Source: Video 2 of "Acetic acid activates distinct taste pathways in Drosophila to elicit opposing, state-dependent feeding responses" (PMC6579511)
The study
The authors test how adult Drosophila melanogaster respond to the taste of acetic acid when fed or starved, using behaviour, silencing of taste neurons and calcium imaging. The main behavioural test is the proboscis extension response: a tastant is touched to the legs or to the labellum (the end of the proboscis) and extension is scored.

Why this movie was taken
It accompanies the leg-stimulation tests. One fly, food-deprived for two days with water available, is filmed while a small piece of Kimwipe (tissue) containing 5% acetic acid is applied to its legs. In this assay flies are fixed on their backs with myristic acid, all legs left free, and given water to satiety before testing. The genotype is not stated for this movie; probably the wild-type strain 2U, usually mated females 3-6 days old. Single greyscale view, no fluorescent marker. No clock or scale bar is visible in the two frames supplied; frame interval and scale are not given.

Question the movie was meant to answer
What does a starved fly do, with its proboscis in particular, when acetic acid is applied to its legs, and for how long?

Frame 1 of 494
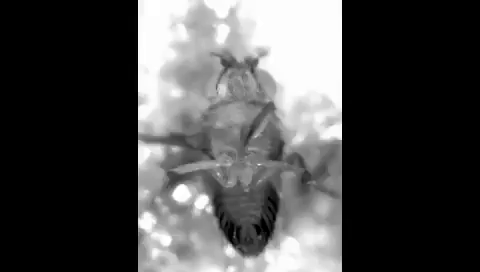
The system is the fly's taste-to-feeding reflex, here before any visible response: the proboscis is retracted, its parts folded into the underside of the head between the eyes, with nothing projecting beyond the head. The fly lies on its back, ventral side toward us, with a foreleg bent across the thorax and other legs held out to the sides. I cannot see the acid-soaked tissue touching a leg, so this is probably the resting baseline.

From other work, taste bristles on the tarsi house gustatory neurons whose axons signal, directly or through the ventral nerve cord, to the subesophageal zone of the brain. When input is appetitive enough, motor neurons there drive muscles that swing out the rostrum, unfold the haustellum and spread the labellar lobes; bitter input suppresses this sequence. Hunger shifts the balance, generally making appetitive tastes more effective and aversive ones less so.

Acetic acid is an ambiguous cue, since it marks fermenting fruit but is potentially harmful at high concentration. Touching it to the legs asks how two days without food biases that decision. Prior water satiation makes thirst a less likely explanation for any extension, although one still frame cannot show how motivated this fly is.

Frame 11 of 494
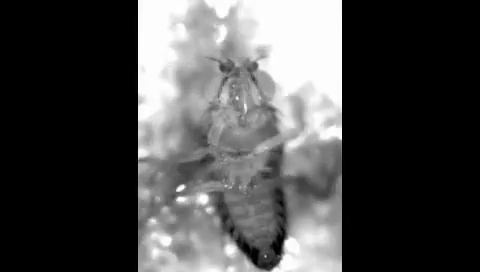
The fly has gone from rest to active leg movement, but its proboscis stays folded as far as it can be seen. Several legs change position from the very first steps. The foreleg that was bent across the thorax swings toward the head and, by the end, probably lies lengthwise over one side of the mouthparts. That long, glossy strip could be mistaken for an extended proboscis. On the uncovered side the mouthparts keep the same folded outline within the oral rim, so neither the rostrum nor the haustellum has visibly moved.

The abdomen also lengthens and straightens, showing more of its ventral surface, which suggests a change in whole-body posture through abdominal muscles or internal pressure.

Leg motor circuits in the ventral nerve cord are evidently active. Touch, acid on the tarsi, grooming or spontaneous struggling against the mount could each explain this. Because I cannot identify the tissue touching a leg, the movement cannot yet be assigned to taste.

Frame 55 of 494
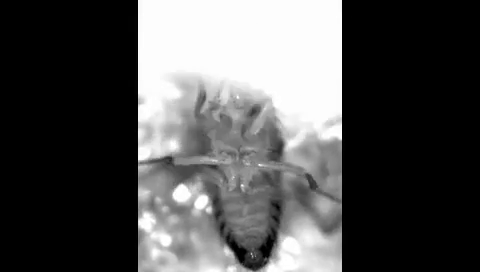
The taste stimulus probably reaches the fly only at the end of this interval. A white sheet, most likely the acid-soaked tissue, now covers the head and lies over the forelegs, which are bent up toward it. This would put acid on the foreleg tarsi, where gustatory neurons could begin signalling. It also hides the mouthparts, so I cannot tell whether the proboscis is responding.

Until then the fly keeps moving its legs: one foreleg repeatedly bends, reaches past the head and folds back, while the other legs flex and straighten. With the mouthparts uncovered, the proboscis stays folded through these movements, so leg motor activity alone does not trigger extension.

Because they precede visible contact, these leg movements are probably spontaneous struggling or grooming rather than a taste response, although acid vapour could arrive earlier.

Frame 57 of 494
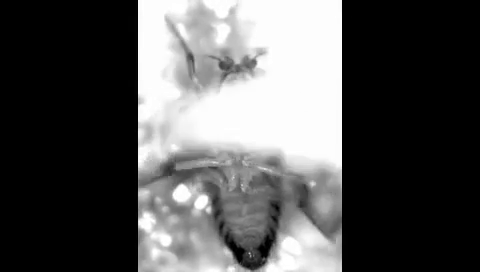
The tissue now probably presses across the legs, bringing acid to more tarsal taste bristles, but the proboscis response remains unknown because the mouthparts are hidden. The sheet has shifted from the head onto the front of the thorax, exposing the front of the head: two rounded antennae, each with a slender arista projecting sideways. This pair could be mistaken for spread labellar lobes, but the aristae identify them as antennae, so they are not evidence of extension.

One foreleg now reaches past the head, and the outstretched legs on both sides bend slightly toward the abdomen. All this appears in a single step, because each picture is stored twice in the file, so contact and movement cannot be ordered. The legs may be withdrawing or pushing against the contact, or the tissue may simply have displaced them. Any acid signal would arrive together with touch from mechanosensory bristles, so this movement cannot be credited to taste alone. The abdomen holds its posture, which argues against a whole-body struggle.

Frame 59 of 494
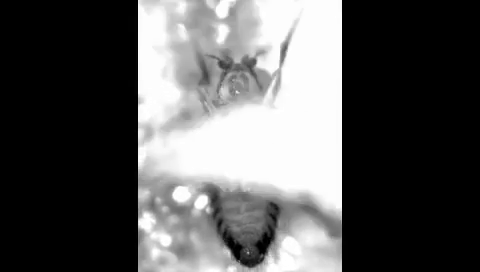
The starved fly has not visibly extended its proboscis, even though the tissue is probably already touching its legs. The tissue has moved back toward the abdomen and uncovered the face, where the glossy mouthparts lie within the rim of the oral opening below the antennae. They look folded, though a slight extension straight toward us would be hard to see. If acid has reached the tarsal bristles, their signal has not yet produced a clear motor response, perhaps because contact is too brief or the circuit is still integrating it.

Both forelegs now flank the head, one reaching past it, with their nearer parts running toward the tissue. The tissue also hides the leg bases near the abdomen, so it may be touching several legs. The forelegs' change could be active movement, displacement by the tissue, or simple uncovering.

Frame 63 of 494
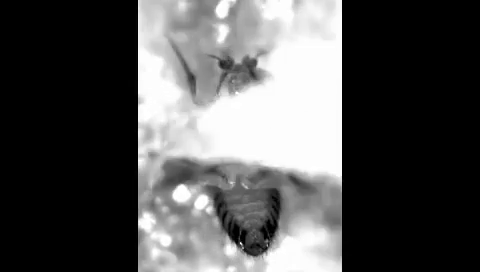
The starved fly is still withholding proboscis extension while its legs and abdomen move. The mouthparts stay folded inside the oral rim until the tissue slides forward over their lower half, and the part still visible keeps the same folded outline. A small movement beneath the tissue cannot be excluded. Acid has probably been against the legs for several frames, so either too few tarsal taste neurons are being driven or their input has not yet brought the proboscis motor neurons to threshold.

One foreleg swings closer to the head before the tissue hides it. The other ends bent and held out beside the head. The tissue may be pushing them, or the fly may be moving them in response to touch or acid.

The abdomen changes more independently: its tip draws toward the thorax in steps, probably as abdominal muscles shorten or curl it. This suggests active body movement as well as passive leg displacement, but it does not distinguish a taste response from struggling. The leg bases next to the abdomen are simply uncovered.

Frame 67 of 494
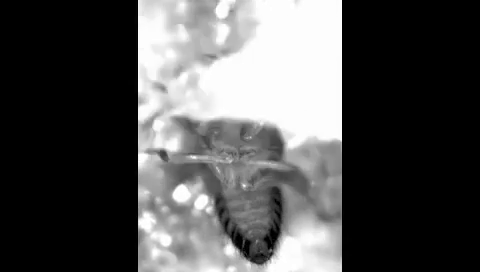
The fly's proboscis response is now unreadable, because the tissue advances over the mouthparts and then the antennae. It probably covers the forelegs beside the head too, so their tarsal taste neurons may still be receiving acid. It could also touch the labellum, whose own taste bristles can trigger extension, so an extension seen next could not be assigned to the legs alone.

Moving the tissue forward uncovers the underside of the thorax. The paired, rounded, glossy structures there are probably leg bases, not mouthparts. A leg held out sideways, probably a middle leg, shifts toward the head as the abdomen lengthens and its tip moves away from the thorax. The front of the abdomen stays put, so this is real extension, partly reversing the earlier shortening. Such back-and-forth posture change fits ongoing struggling or a response to touch, though acid could contribute. The leg may also have been released or pulled by the tissue.

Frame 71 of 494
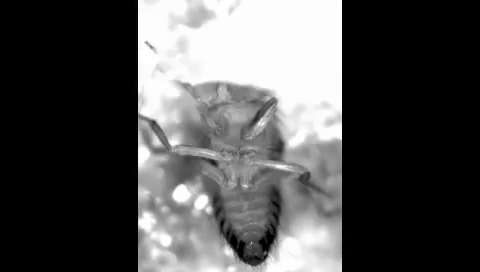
The fly keeps moving its legs, but its proboscis response still cannot be read. The tissue retreats only far enough to expose the rear underside of the head. A pale midline structure there could be the base of the mouthparts or the membrane around it, and it is not evidence of extension because the rest stays hidden.

One foreleg femur now points diagonally from the front of the thorax toward the tissue, and a thin segment beside the head, probably the end of the other foreleg, becomes partly covered. Acid is therefore probably still reaching foreleg tarsi, though the labellum may be exposed too.

The middle legs bend differently: one turns its outer part toward the head, the other toward the abdomen. A hind leg then shifts on one side only. Those legs lie clear of the tissue, so their motor circuits are probably active rather than the legs simply being pushed. The abdomen barely changes, so the movement is now mainly in the legs, fitting touch-evoked or spontaneous struggling as well as taste.

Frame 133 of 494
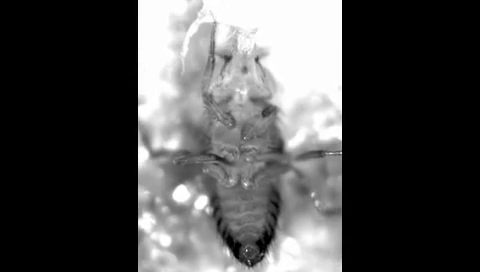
The starved fly begins its first proboscis extension, and starts it toward one side. The mouthparts still look folded as the tissue slides forward off them at frames 73-77. At 79 the rostrum probably lifts, then sinks back by 81. From 83 to 91 a glossy mass, most likely the labellum, lies well off the midline at the edge of the oral opening, on the side where one foreleg's end reaches the tissue. By 93-95 it has swung to the midline and points straight ahead: the lifted rostrum, with a dark midline spot, fills the opening, and the blunt labellum lies at the tissue.

In other work, sugar on one leg draws the proboscis toward that side, as does activating one side's haustellum motor neuron (PMC5315463). Another fly in this study does the same when acid touches one side's legs. The sideways start thus favours acid on that foreleg as the trigger, although the tissue had crossed the mouthparts and may have wetted the labellum.

From 95 to 133 the shape barely changes, so the motor neurons are holding the extension rather than producing a brief flick; labellar contact may now help sustain it. The middle legs reposition by frame 81 and then stay almost still, so general struggling is a poor explanation.

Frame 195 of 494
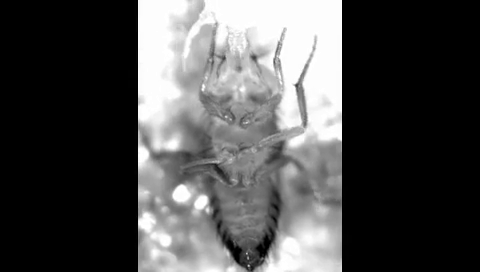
The fly holds its proboscis straight out through frame 165, then makes a quick run of partial retractions and re-extensions. The distal part is drawn back over the rostrum at frames 169, 173, 179 and 183, reaching forward between them, and from 185 it points steadily ahead again. Each fold lasts only one distinct image. The rostrum mostly stays lifted and the foreleg tip stays at the tissue, so this independent movement strengthens the reading that the distal part is the haustellum and labellum rather than wet tissue. Flexor and extensor motor neurons are probably alternating, as in repeated feeding attempts, though such quick folds are too sparsely sampled to give a true rhythm.

The first two folds come while all the legs are still. During the next two, the other foreleg unfolds beside the head and the middle leg on that side folds across the thorax, swinging forward by 185. The fly may be reaching toward the source or struggling. The abdomen hardly moves, and extension persists both with still and moving legs, so the two motor programs are separable. Tarsal acid could be sustaining extension, but labellar contact remains possible.

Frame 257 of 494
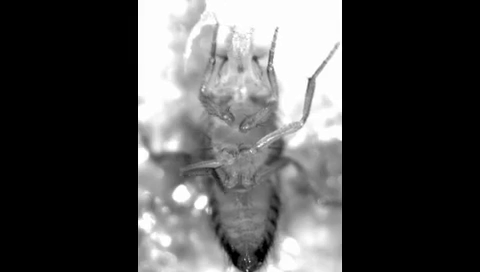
The starved fly is still holding its proboscis out and refolds it in two more episodes. The glossy distal part is drawn back at frames 211-213 and more weakly at 217, points forward through 245, is drawn back as a rounded mass at 247 and points forward again by 249. The rostrum's midline spot stays visible throughout, so the rostrum probably remains lifted while mainly the haustellum folds. In other work, separate motor neurons extend or flex these joints (PMC7316511, PMC5315463), which would allow one to cycle while the other is held.

The tip ends in two small points during the held phases, much as earlier in the extension. They may be the edges of parted labellar lobes, as in attempted ingestion, though glare at the tip makes this tentative.

One middle leg folds across the thorax by frame 201, stays there until 219, then swings out by 225. The proboscis stays extended through both sweeps and refolds while the leg is still, so struggling does not explain the cycle. One foreleg tip remains at the tissue, so tarsal acid could still be sustaining the drive; labellar contact cannot be excluded.

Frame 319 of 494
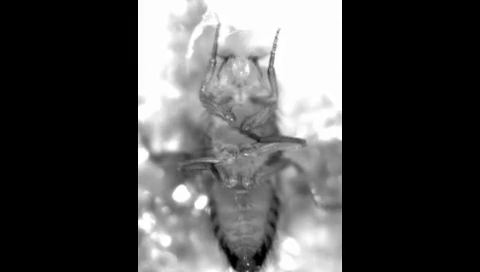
The starved fly keeps its proboscis out with brief refoldings, then withdraws it much more fully. The distal part draws back at frame 265 and, less completely, at 283-285 and 289, returning forward each time. After a steady hold at 291-309 it starts back at 311, and at 313-319 it lies folded inside the oral rim with the rostrum's midline spot hidden and the front of the head exposed. This is more complete than the earlier refoldings, so the rostrum has probably dropped as well as the haustellum folding. Mouthparts returning to their resting place while the nearby tissue edge stays put also make it much more likely that the projecting structure was the proboscis, not wet tissue.

One foreleg tip still lies at the tissue, so loss of tarsal contact does not obviously explain the withdrawal. Taste neurons may be adapting, inhibitory input may be winning, or this may be a pause in a repeating motor cycle.

One middle leg folds across the thorax at 287-291, then holds still. The folds at 265, 283-285 and 313-319 come without that leg moving, again separating the two motor programs.

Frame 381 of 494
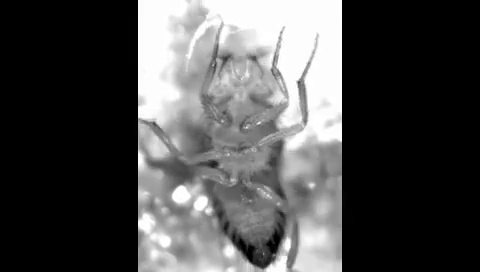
The starved fly extends its proboscis again, less steadily and toward one side, then withdraws it as its body begins to move. The withdrawal at 319 was a pause: the proboscis is out again at 323, folded at 329 and out at 333. From 335 to about 351 the glossy distal part repeatedly swings off the midline, toward the side where a foreleg tip lies at the tissue. Direction-selective haustellum motor neurons could produce this, as when one-sided leg taste steers the proboscis in other work (PMC5315463), although the fly may also be searching. By 357-365 it is partly drawn in, with two pale lobes at its front that may be the labellum seen more end-on. The midline spot reappears at 367-371, the distal part folds back at 377-379, and at 381 only a pale U remains inside the oral rim, much like the pause at 315.

The legs start first. From 363 one middle leg and a hind leg swing, then the other middle leg moves and the abdomen bends sideways, all before the final fold is complete. This looks like struggling, and feeding drive may be giving way to it. One foreleg tip remains at the tissue, so lost acid contact does not obviously explain retraction; adaptation or inhibition might.

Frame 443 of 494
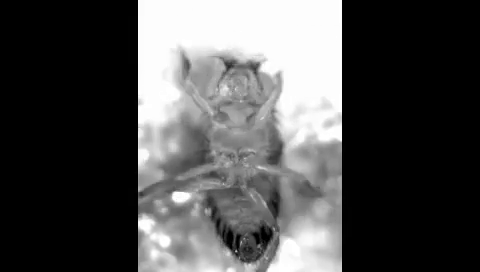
The starved fly completes its withdrawal and keeps its proboscis in while its legs and abdomen work hard. The pale U seen at frame 381 settles into a compact, glossy mass inside the oral rim by 387, and the mouthparts keep that shape to 443, with no extension visible.

The middle legs sweep repeatedly toward the head and back, and one hind leg swings out, then folds along the abdomen. The abdomen shortens and by 443 its tip has curled up to face us, probably through ventral muscle contraction. This fits struggling or an avoidance response.

The tissue has not left: it still covers the space in front of the head, and both foreleg ends stay near it through about frame 427. The retraction therefore probably does not reflect lost acid. Adaptation, aversive tarsal input or competition from escape circuits could be suppressing the proboscis motor neurons; the withdrawn labellum also no longer lies at the tissue to add its own taste input. From 435 the forelegs pull back and sweep beside the head, and by 443 white material, probably shifted tissue, hides their ends, so contact may continue, without visible extension.

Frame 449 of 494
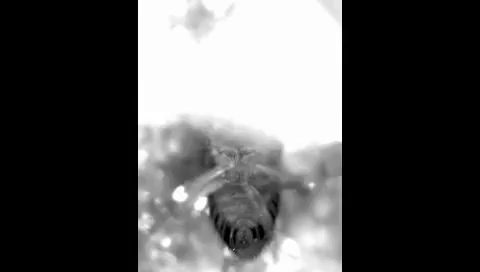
The starved fly keeps its proboscis folded as the acid tissue sweeps back over it, and from then on its mouthparts are hidden. At frame 445 they still form the same compact mass inside the oral rim, although both forelegs have changed posture: one bends back beside the head while the other swings inward next to the mouthparts. The tissue, which had stayed just in front of the head until now, covers most of the head by frame 447, then the forelegs and front of the thorax by 449. This could be a fresh application or the start of its removal. Its blurred edge means it may lie partly above the fly, so contact with the tarsi is only probable, and the labellum may be touched too.

One hind leg folds across the abdomen, reaches its tip and then moves away, while the middle leg on that side folds and swings out again. These legs lie clear of the tissue, so their motor circuits are active, as in struggling or grooming. The abdominal tip stays curled. Whether the proboscis responds to this sweep cannot be seen.

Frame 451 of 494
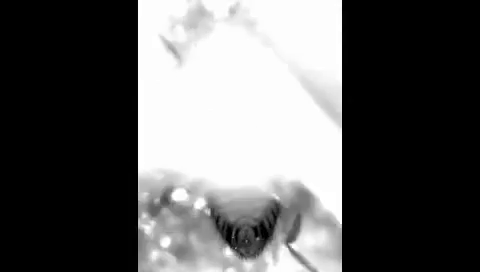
The fly's proboscis response cannot be read here, because the tissue now covers the head, the thorax and the front of the abdomen. Acid could therefore be reaching taste bristles on middle and hind legs as well as forelegs, which would recruit more tarsal neurons than before. The blurred tissue edge suggests part of it is still above the fly, so wider contact is possible but not shown.

Beside the abdomen, one leg now projects from under the tissue, sharply bent with its thin outer part pointing away from the body. It is probably the middle or hind leg of that side, but its base is hidden. The fly may be flexing it against the contact, or the advancing tissue may have pushed it there; its appearance coincides with the tissue's move, so I would not call it a taste response.

The abdominal tip stays curled with almost no change, so the ventral muscles are probably still holding that posture, and the added contact has not visibly triggered a new whole-body struggle.

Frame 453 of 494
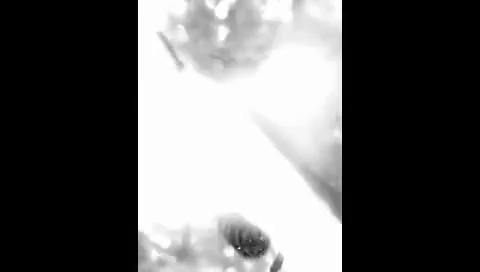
The fly's proboscis response is still unreadable, although the tissue is clearing the front of the head. The space ahead of the head and a blurred strip of the head's front edge show again, but the tissue still lies over the place where the mouthparts should be. A small dark mark in that strip sits where an antenna and its arista should lie, so it is probably that and not the labellum.

The tissue now reaches further over the abdomen, leaving mainly its tip exposed, so acid could be reaching middle and hind tarsi, though contact is not visible. The sharply bent leg is no longer seen; a short segment beside the abdominal tip may be part of it, either drawn back by the fly or pushed by the tissue. Only one step separates this from the previous view, so the movement cannot be timed against contact. The abdominal tip stays in nearly the same place, giving no sign of a large new struggle.

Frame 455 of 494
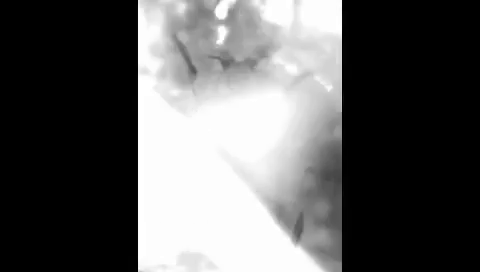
The fly's proboscis response is still hidden, although the tissue has drawn back a little toward the abdomen and shows more of the face. Two dark, rounded structures now stand out there, one with a slender process projecting sideways, so they are probably the antennae with an arista. The mouthparts should lie just beyond, still under the tissue, so neither extension nor retraction can be claimed.

A thin leg segment beside the head, probably the end of a foreleg, has moved inward while the head stays in place. The fly may be flexing that leg, or the tissue may be dragging it. The tissue also covers almost all of the abdomen, with one leg segment showing at its edge, so acid could be reaching tarsi on several legs. The curled abdominal tip is no longer visible, so continued struggling cannot be judged.

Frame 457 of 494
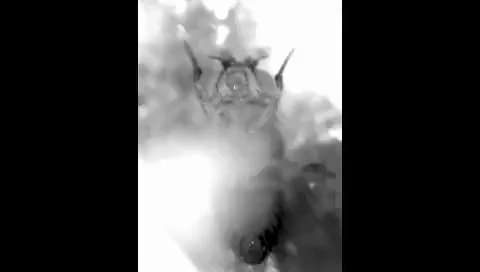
The starved fly has its proboscis in, or nearly so, when its mouthparts come back into view as the tissue slides off the head toward the abdomen. A compact rounded mass sits within the oral rim just below the antennae, much like the folded mouthparts before the sweep, though an extension straight toward us would be foreshortened. The sweep has therefore not restarted a sustained extension, but a brief one under the tissue could have been missed.

The space in front of the head is clear for the first time since the tissue arrived, so this sweep probably ends the application rather than starting another. Both forelegs are bent up beside the head with their thin ends pointing forward past the antennae, apparently clear of the tissue. Acid input from foreleg tarsi has probably stopped, except for any liquid left on the bristles. The tissue still blurs the thorax and one side of the abdomen, so middle or hind legs may still be touched. The abdominal tip is visible again as a rounded end facing us, consistent with the ventral curl having persisted. One foreleg has shifted only slightly; the other may simply have been uncovered.

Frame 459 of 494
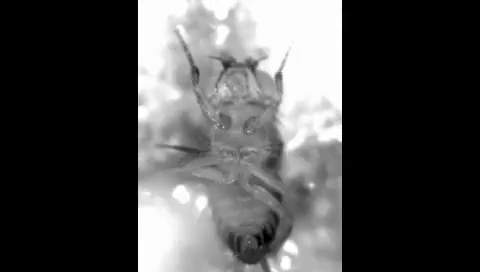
The starved fly keeps its proboscis folded as the acid tissue comes off its legs. The mouthparts still lie within the oral rim below the antennae; their rounded outline is slightly less distinct, but nothing swings out past the rim. Any acid drive now would have to come from liquid left on the tarsal bristles, and it is evidently not enough to bring the proboscis motor neurons to threshold. Adaptation or aversive input could contribute, since the proboscis was already in while the tissue was still at the forelegs.

One foreleg reaches further forward beside the head while the head stays put. With no tissue visible against it, the fly is probably straightening the leg itself.

The thorax, the other legs and most of the abdomen are simply uncovered. One hind leg lies folded along the abdomen, and legs on the other side are held out. The abdominal tip is still curled toward us, which supports a posture held through the sweep rather than a new struggle.

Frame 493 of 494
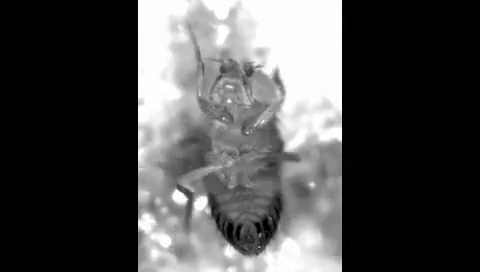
The starved fly keeps its proboscis folded after the acid tissue has gone, while its legs continue to move vigorously. The last white material beside the abdomen has disappeared by frame 465. One hind leg then unfolds from the abdomen, both hind legs reach backward by 483, and the middle legs flex and straighten. One foreleg swings sideways several times, at 477, 481 and 491, folding back beside the head after each swing. With nothing touching these legs, their motor circuits are probably producing struggling or grooming, perhaps partly driven by residual acid.

From about frame 481 the head appears slightly turned, showing more of its front between the antennae. Two brighter patches on the mouthparts appear with this turn, but nothing projects beyond the oral rim in any view, so I read them as folded mouthparts at a new angle.

The long, repeated extension thus had ended before the tissue left and does not return. Adaptation, aversive input or a switch to struggling could explain this; the abdominal tip remains curled.

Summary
In this reflex, tarsal taste neurons signal to the subesophageal zone, whose motor neurons lift the rostrum, unfold the haustellum and open the labellum; other work shows that hunger biases this decision. This fly began with its proboscis folded and moved its legs before any visible contact. Tissue reached the body at about frame 55 and crossed the legs and mouthparts, which stayed folded whenever visible through 77. The proboscis probably lifted first at 79, lay toward the side of a foreleg at the tissue at 83-91, and pointed straight out from 93-95. It then stayed out until 309 apart from brief refoldings, withdrew at 313-319, came out again less steadily and partly sideways, and was folding for good by 377-383. Legs and abdomen started to struggle from about 363, just before that final fold. The tissue stayed in front of the head, with foreleg ends near it to about 427, yet the proboscis remained folded. At 445-459 the tissue swept back over the fly and left; no extension was seen after it, through 493. Times are in frames because the frame interval is unknown; each picture is stored twice, so the file holds 247 distinct images.

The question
The movie answers largely. It shows a starved fly extending its proboscis during acid application and holding it out, with brief refoldings, rather than flicking it once; 257 shows this most clearly against the folded mouthparts in 1, 63 and 493. The response spans about 300 file frames (79 to about 381), or 150 distinct images, with its longest unbroken hold from 95 to 165; seconds cannot be given. First visible lifting comes about 24 frames after the tissue reaches the fly, but the mouthparts were hidden for part of that time. The sideways start supports a tarsal trigger. Another fly in this study extends toward whichever side's legs are touched. Once out, the labellum probably lay at the tissue, so its own taste bristles may have sustained the response. The response ended while tissue was still at the forelegs. Without fed or water-only trials, neither hunger nor acid is isolated as the cause.

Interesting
1. The haustellum refolds many times during one long extension: four times at 169-183, then near 211-217, 247, 265 and 283-289, before the deep withdrawal at 313-319. The fly may be making repeated ingestion attempts, using the separate motor neurons known for each proboscis joint (PMC7316511, PMC5315463). I am confident of the refolding; its timing is irregular, and folds lasting one or two images are too sparsely sampled for a rhythm. Side-view, high-speed filming with dye in the acid, while silencing individual proboscis motor neurons, would test this.

2. The proboscis lies toward one side at 83-91 and again at about 335-351, both times the side of the foreleg tip at the tissue. In other work, one-sided sugar on a leg, or one-sided activation of a haustellum motor neuron, steers the proboscis likewise (PMC5315463). I am fairly confident of the direction but not of the cause, since the tissue also lay near the mouthparts. Touching one foreleg at a time, with the labellum shielded, would test it.

3. The proboscis stays in from about 383 although the tissue is still at the forelegs, as the abdomen, long and straight during extension (257), bends and curls (391, 451). Taste adaptation, aversive input, loss of labellar contact or competition from struggling could explain this. I am confident of the order but, from one fly, not of the cause; the abdomen also changed length before contact. Repeated leg-only contacts with acid, water and sugar, with calcium imaging of tarsal neurons, would separate these explanations.

